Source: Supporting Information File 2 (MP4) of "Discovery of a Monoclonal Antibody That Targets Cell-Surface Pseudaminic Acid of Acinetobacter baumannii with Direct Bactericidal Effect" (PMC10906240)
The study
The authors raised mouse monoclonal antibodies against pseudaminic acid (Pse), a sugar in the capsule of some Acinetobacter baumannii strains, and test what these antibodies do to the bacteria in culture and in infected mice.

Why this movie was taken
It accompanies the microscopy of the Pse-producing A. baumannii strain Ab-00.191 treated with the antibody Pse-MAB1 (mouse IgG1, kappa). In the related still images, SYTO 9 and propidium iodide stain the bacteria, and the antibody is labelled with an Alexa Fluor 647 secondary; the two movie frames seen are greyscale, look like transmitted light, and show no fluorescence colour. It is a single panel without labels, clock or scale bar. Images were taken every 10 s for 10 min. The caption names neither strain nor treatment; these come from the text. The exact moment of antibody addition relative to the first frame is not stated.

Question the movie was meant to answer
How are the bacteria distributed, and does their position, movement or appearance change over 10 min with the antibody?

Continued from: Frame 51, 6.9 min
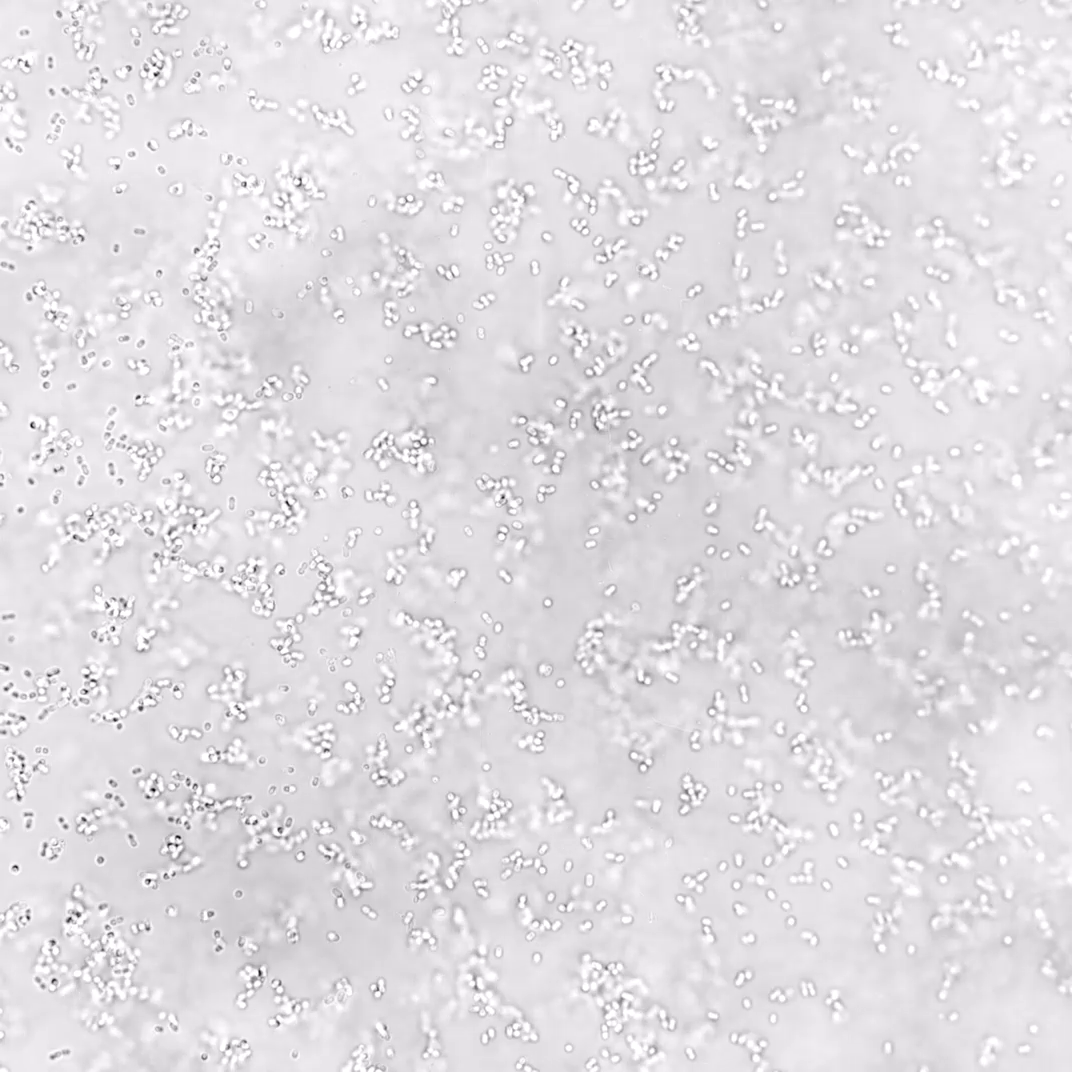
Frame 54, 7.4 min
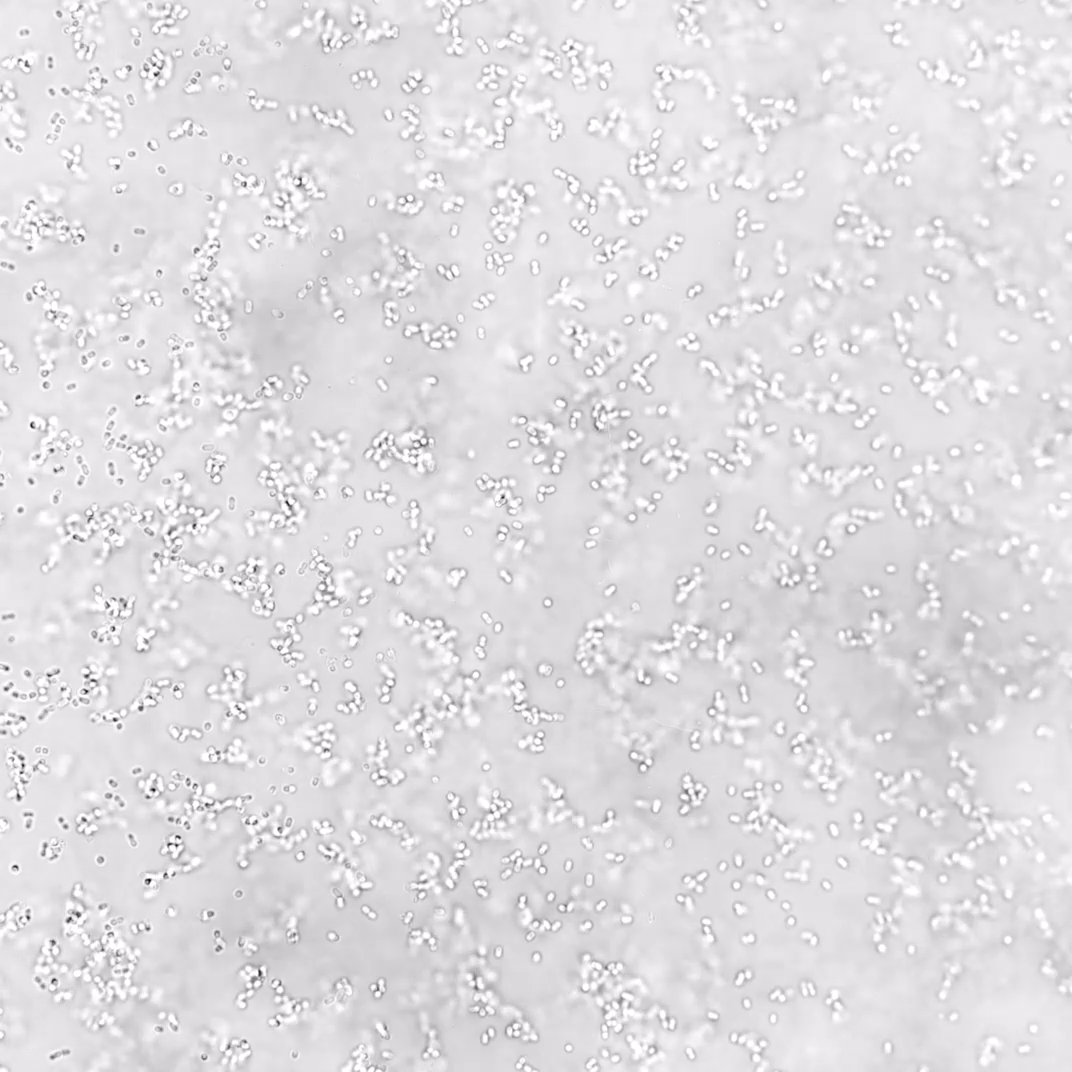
The attached layer remains essentially fixed for another 30 s while the liquid above it keeps renewing its load of suspended aggregates. The diffuse shadow over the lower left clusters slides right and down, and the one over the central clusters thins as darkening builds toward the right-hand clusters. Another shadow gathers in the upper left. Repeated drift toward the same side of the field favours slow flow, although a fading shadow may also mean a change in depth. The inner mass beside the left clusters stays, so it is probably resting on or held by taller clusters.

Near the top, left of centre, a blurred small group resolves into a short row of cells while its neighbours barely change. It probably tilted or sank still joined, a minor adjustment. Suspended material therefore passes over the layer with little capture, and attached cells show no clear detachment or lysis. Pse-MAB1 bridging remains compatible but unproven.

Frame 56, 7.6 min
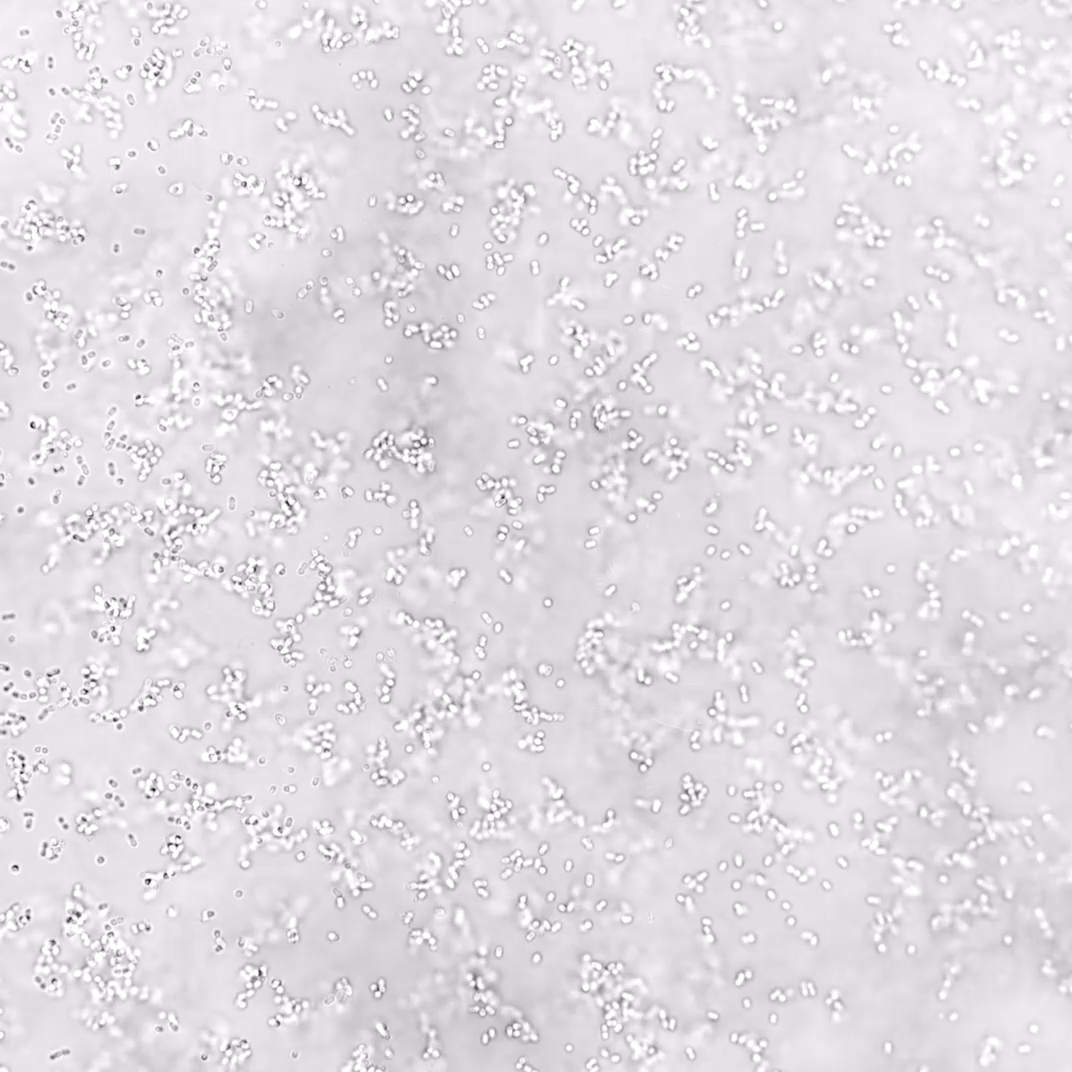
The attached bacteria hold still for another 20 s while slow flow keeps carrying loose aggregates over them. The shadow that had gathered in the upper left drifts right, and the one over the lower left clusters slides right and down; each moves very roughly eight cell widths. Similar displacements so far apart are hard to get from independent diffusion of such large bodies, so this supports bulk flow across much of the field.

Above the compact left-central cluster, diffuse patches darken and join into a long band. Several aggregates probably now overlap in projection, since material that was already faintly visible there deepens as the upper one arrives. The band alone cannot show that they have stuck together. The inner mass beside the left clusters again stays behind, consistent with being held or in slower fluid.

I see no clear landing, detachment or lysis, so cohesion through Pse-MAB1 remains possible but is not tested here.

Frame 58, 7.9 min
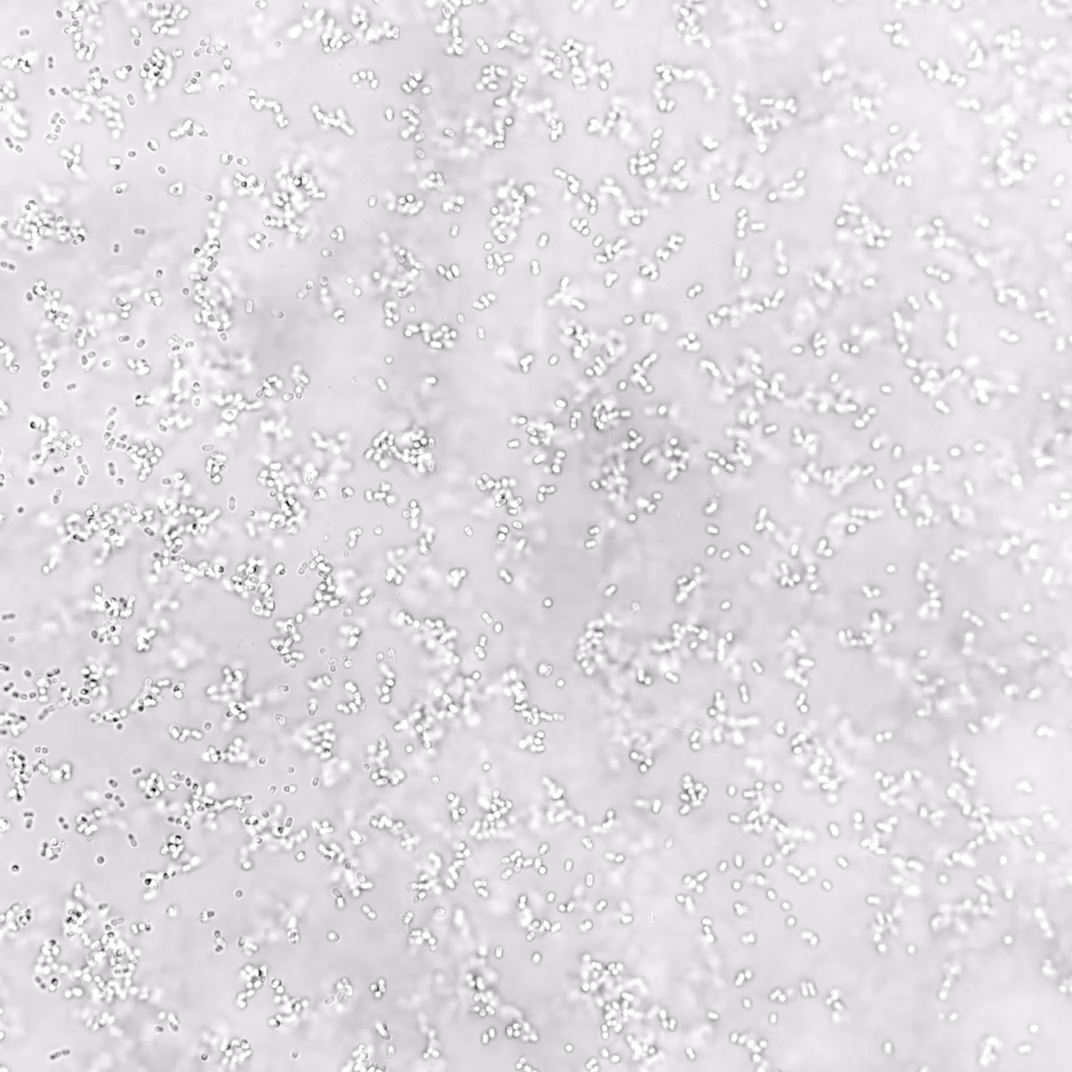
Free clumps now dock onto attached cells while the suspended aggregates overhead move apart again. Near the upper left, a small clump that had hovered beside a short attached chain comes into focus at 7.8 min against the chain's free end and stays, lengthening the chain. Near the left edge, a blurred body sinks beside a small cluster and sharpens into a few touching cells, though it is still turning, as if held by only one or two contacts. Neighbouring cells keep their places, so these are arrivals. End-to-end docking builds the open, branched shapes seen across the field, and Pse-MAB1 bridging or natural clumping could hold such contacts equally well.

The long band above the compact left-central cluster pales and breaks up within 20 s, while darkening builds over the right-central clusters and the open area just below them. That supports reading the band as aggregates overlapping in depth rather than one newly joined mass. Slow flow probably carried part of it right and down. The shadow over the lower middle clusters also thins, and the inner mass beside the left clusters remains, paler. I see no clear detachment or lysis.

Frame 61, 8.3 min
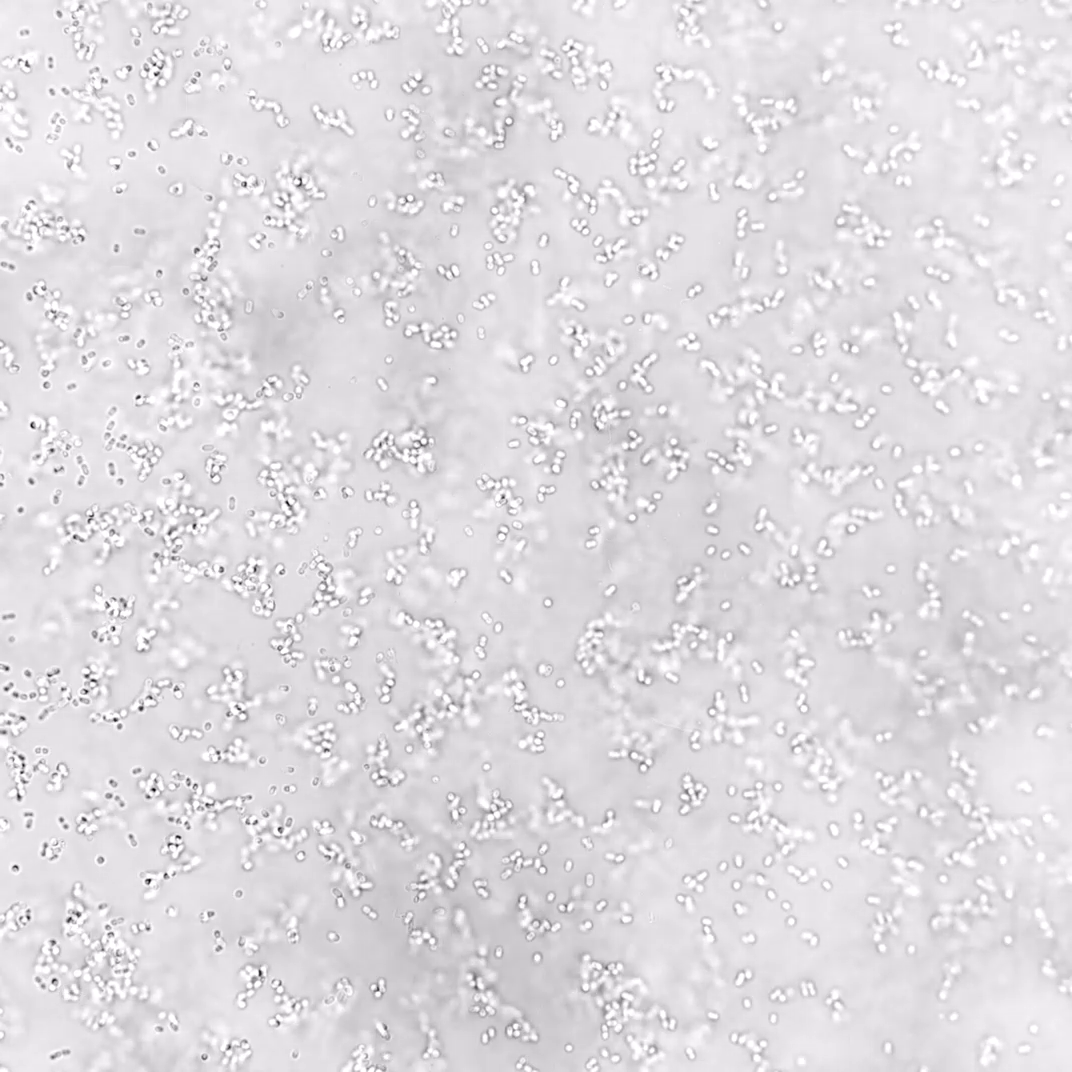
Two loosely held clumps show how bacteria join the surface layer while the older clusters stay fixed. Left of centre, a small rolling clump that has hovered low over the glass reaches a small attached group and stops against it at about 8.3 min, so one cluster forms from two. Near the lower left edge, the group that sank beside a cluster keeps turning on the spot, held but not yet locked. Such captures need cell-to-cell adhesion, and Pse-MAB1 bridges or natural stickiness could both supply it.

Blurred cells beside and above the lower-left clusters hold the same shape and place for 20 s. They are probably upper parts of three-dimensional clumps supported by cells below. Overhead, the diffuse shadow from the lower left slides right and down, deepening over the lower middle clusters as the area behind it clears. The shadow over the right-central clusters pales, which fits the same flow, though changes in depth could contribute. The inner mass beside the left clusters again stays behind. I see no clear detachment or lysis.

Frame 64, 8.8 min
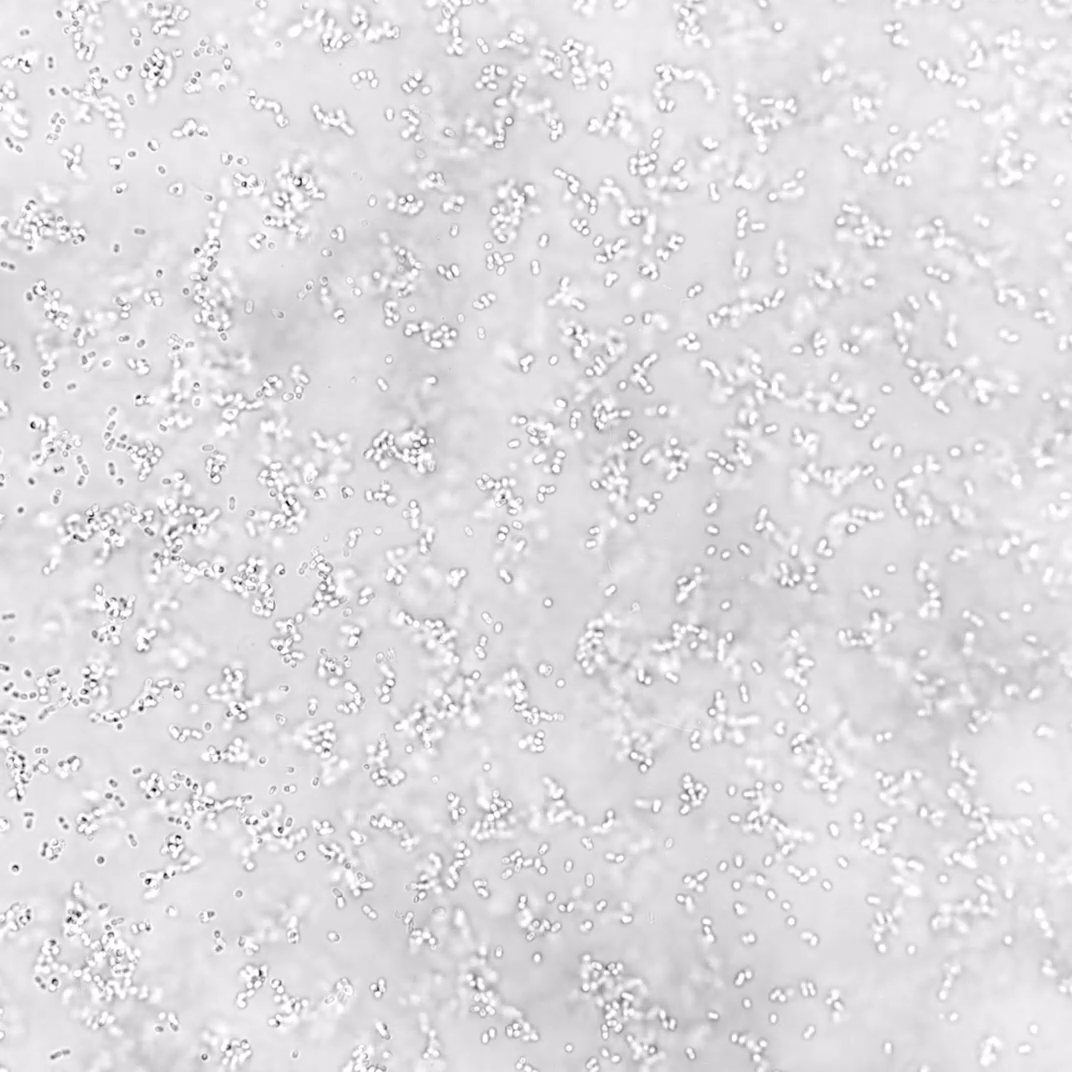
Slow flow keeps carrying loose aggregates over an attached layer that barely responds. The diffuse mass over the lower middle clusters slides right and slightly down by some 20 cell widths in 30 s, paling as it goes. The chains, pairs and lone cells it uncovers keep the same spacing. Darkening below the right-central clusters also shifts down and right, while the inner mass beside the left clusters stays behind, probably held or in slower fluid. Fresh darkening at the left edge suggests that more material is entering.

Near the lower left edge, the recently captured group is still loose. It turns and shifts between successive views but never leaves its neighbourhood, so it is probably tethered by one or two contacts to glass or to the nearby cluster, and its cells stay joined throughout. In the upper middle, a blurred, rod-like chain that had been hanging between two attached groups comes into focus at 8.8 min, as if landing across the gap. Such tethered motion means that cohesion within a clump can precede firm anchorage. No clear lysis is visible, and Pse-MAB1 bridging remains untested.

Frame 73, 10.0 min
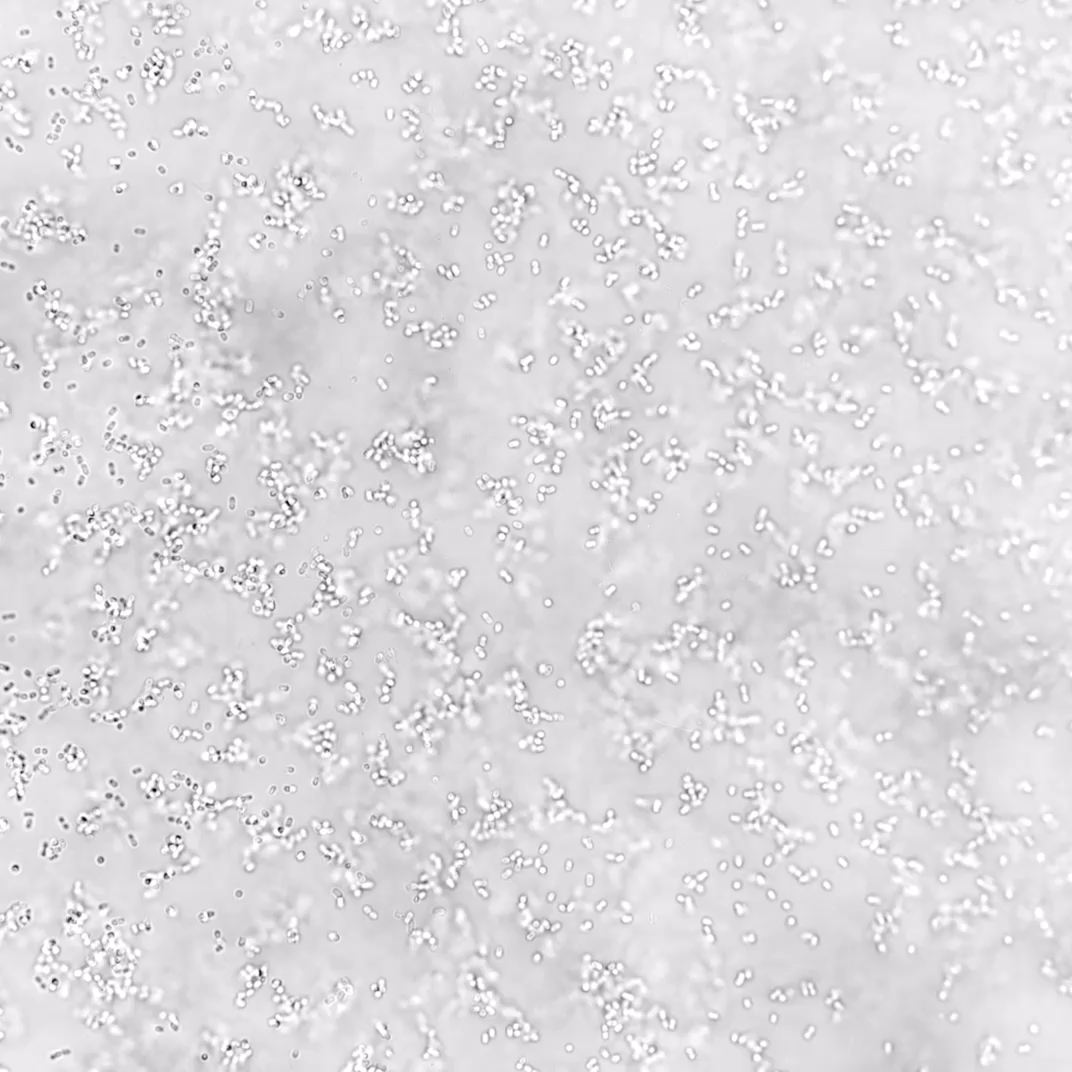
The aggregates end the 10 min as stable, surface-held clusters, while slow flow still carries loose material over them. From 8.8 to 10.0 min, the diffuse mass at the bottom of the field drifts right toward the lower right clusters and pales, and darkening persists over the lower middle clusters. Chains, pairs and lone cells beneath keep their spacing. The inner mass beside the left clusters still holds its place, as if lodged on taller ones.

The last loose arrivals lock down. The compact group near the lower left edge goes on turning until about 9.4 min, then stays still as several touching cells, about a minute and a half after it sank. Loose attachment therefore did not mean loose cell-to-cell bonds. In the upper middle, the chain that landed at 8.8 min swings a little and by about 9.2 min spans the gap between two attached groups, linking them into one branch.

Across the movie, clustering was mostly complete before the first frame; later growth came from sparse landings, without clear lysis. That is compatible with early agglutination by Pse-MAB1, but only an untreated field could exclude natural clumping.

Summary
*A. baumannii* has no flagella, so its cells reach one another by diffusion, settling and flow. Its capsule displays many copies of pseudaminic acid, so two-armed Pse-MAB1 could bridge neighbouring cells; IgG against another bacterial capsule, that of pneumococcus, does agglutinate cells [PMC5347990]. At 0.0 min the bacteria already form chains and open, branched clusters with depth, among singles and pairs. Most in-focus cells are locked in place, including the singles, so adhesion to the glass probably holds many of them: about 94% of some 700 cell-sized features present at 1.5 min are still in place at 10.0 min. The layer gains small, mostly ready-made groups, such as a pair right of the large central cluster (by 1.5 min), a curved chain in the lower middle (from 4.6 min) and a chain that joins two groups in the upper middle (8.8–9.2 min). Landings become rarer, from very roughly eight to about three per minute after 6 min. Some groups pivot for a minute or more before they lock, and some free cells approach attached ones and drift off again. Overhead, loose aggregates drift mostly right and down from the start, probably in slow flow near 1 µm/s, while one mass beside the left clusters stays behind. At 10.0 min the original architecture persists, slightly more filled in, without clear lysis.

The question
The movie answers this partly. It shows the distribution clearly: branched, three-dimensional clusters with singles and pairs between them, at 0.0 min and still at 10.0 min. Attached bacteria barely move; the changes are landings (compare 0.0, 2.8 and 4.9 min), pivoting of newly landed groups and drifting suspended material (0.0–10.0 min). Cell outlines stay largely intact, and the brightening at 1.1 min was a single focus step. The movie does not show that Pse-MAB1 caused the clustering, because clusters predate the first frame, antibody timing is unknown and no untreated field is shown. Nor can intact outlines establish viability.

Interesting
Singles and pairs persist on the glass between clusters at 10.0 min, and one free cell sat beside an attached single for some 20 s (1.8–2.1 min), then left. They could carry less capsule or antibody, or the residents may have stuck before meeting a partner. Less capsule need not mean less clumping: in another clinical isolate, variants without visible capsule formed small aggregates [PMC12892936]. The persistence is clear; the cause is a guess. Measuring antibody and capsule signal per cell, and repeating on non-adhesive glass, would separate these.

Newly landed groups turn on the spot yet stay joined, for about 90 s near the lower left edge (7.8–9.4 min) and almost a minute just right of the central clusters (3.3–4.2 min). Their bonds may form before, and be stronger than, their hold on glass. I am confident of the motion, because neighbours stay still and equally sharp, but not of the bond. Confocal stacks, shear, and monovalent Fab fragments, which should not bridge cells, would test it.

Attached cells show no evident crawling, although many *A. baumannii* strains twitch using type IV pili [PMC8451467]. Antibody, glass adhesion or inactive pili could explain this. I am confident of the stillness over 10 min, not its cause. Untreated and pilus-mutant cells on a twitching-permissive surface would help.

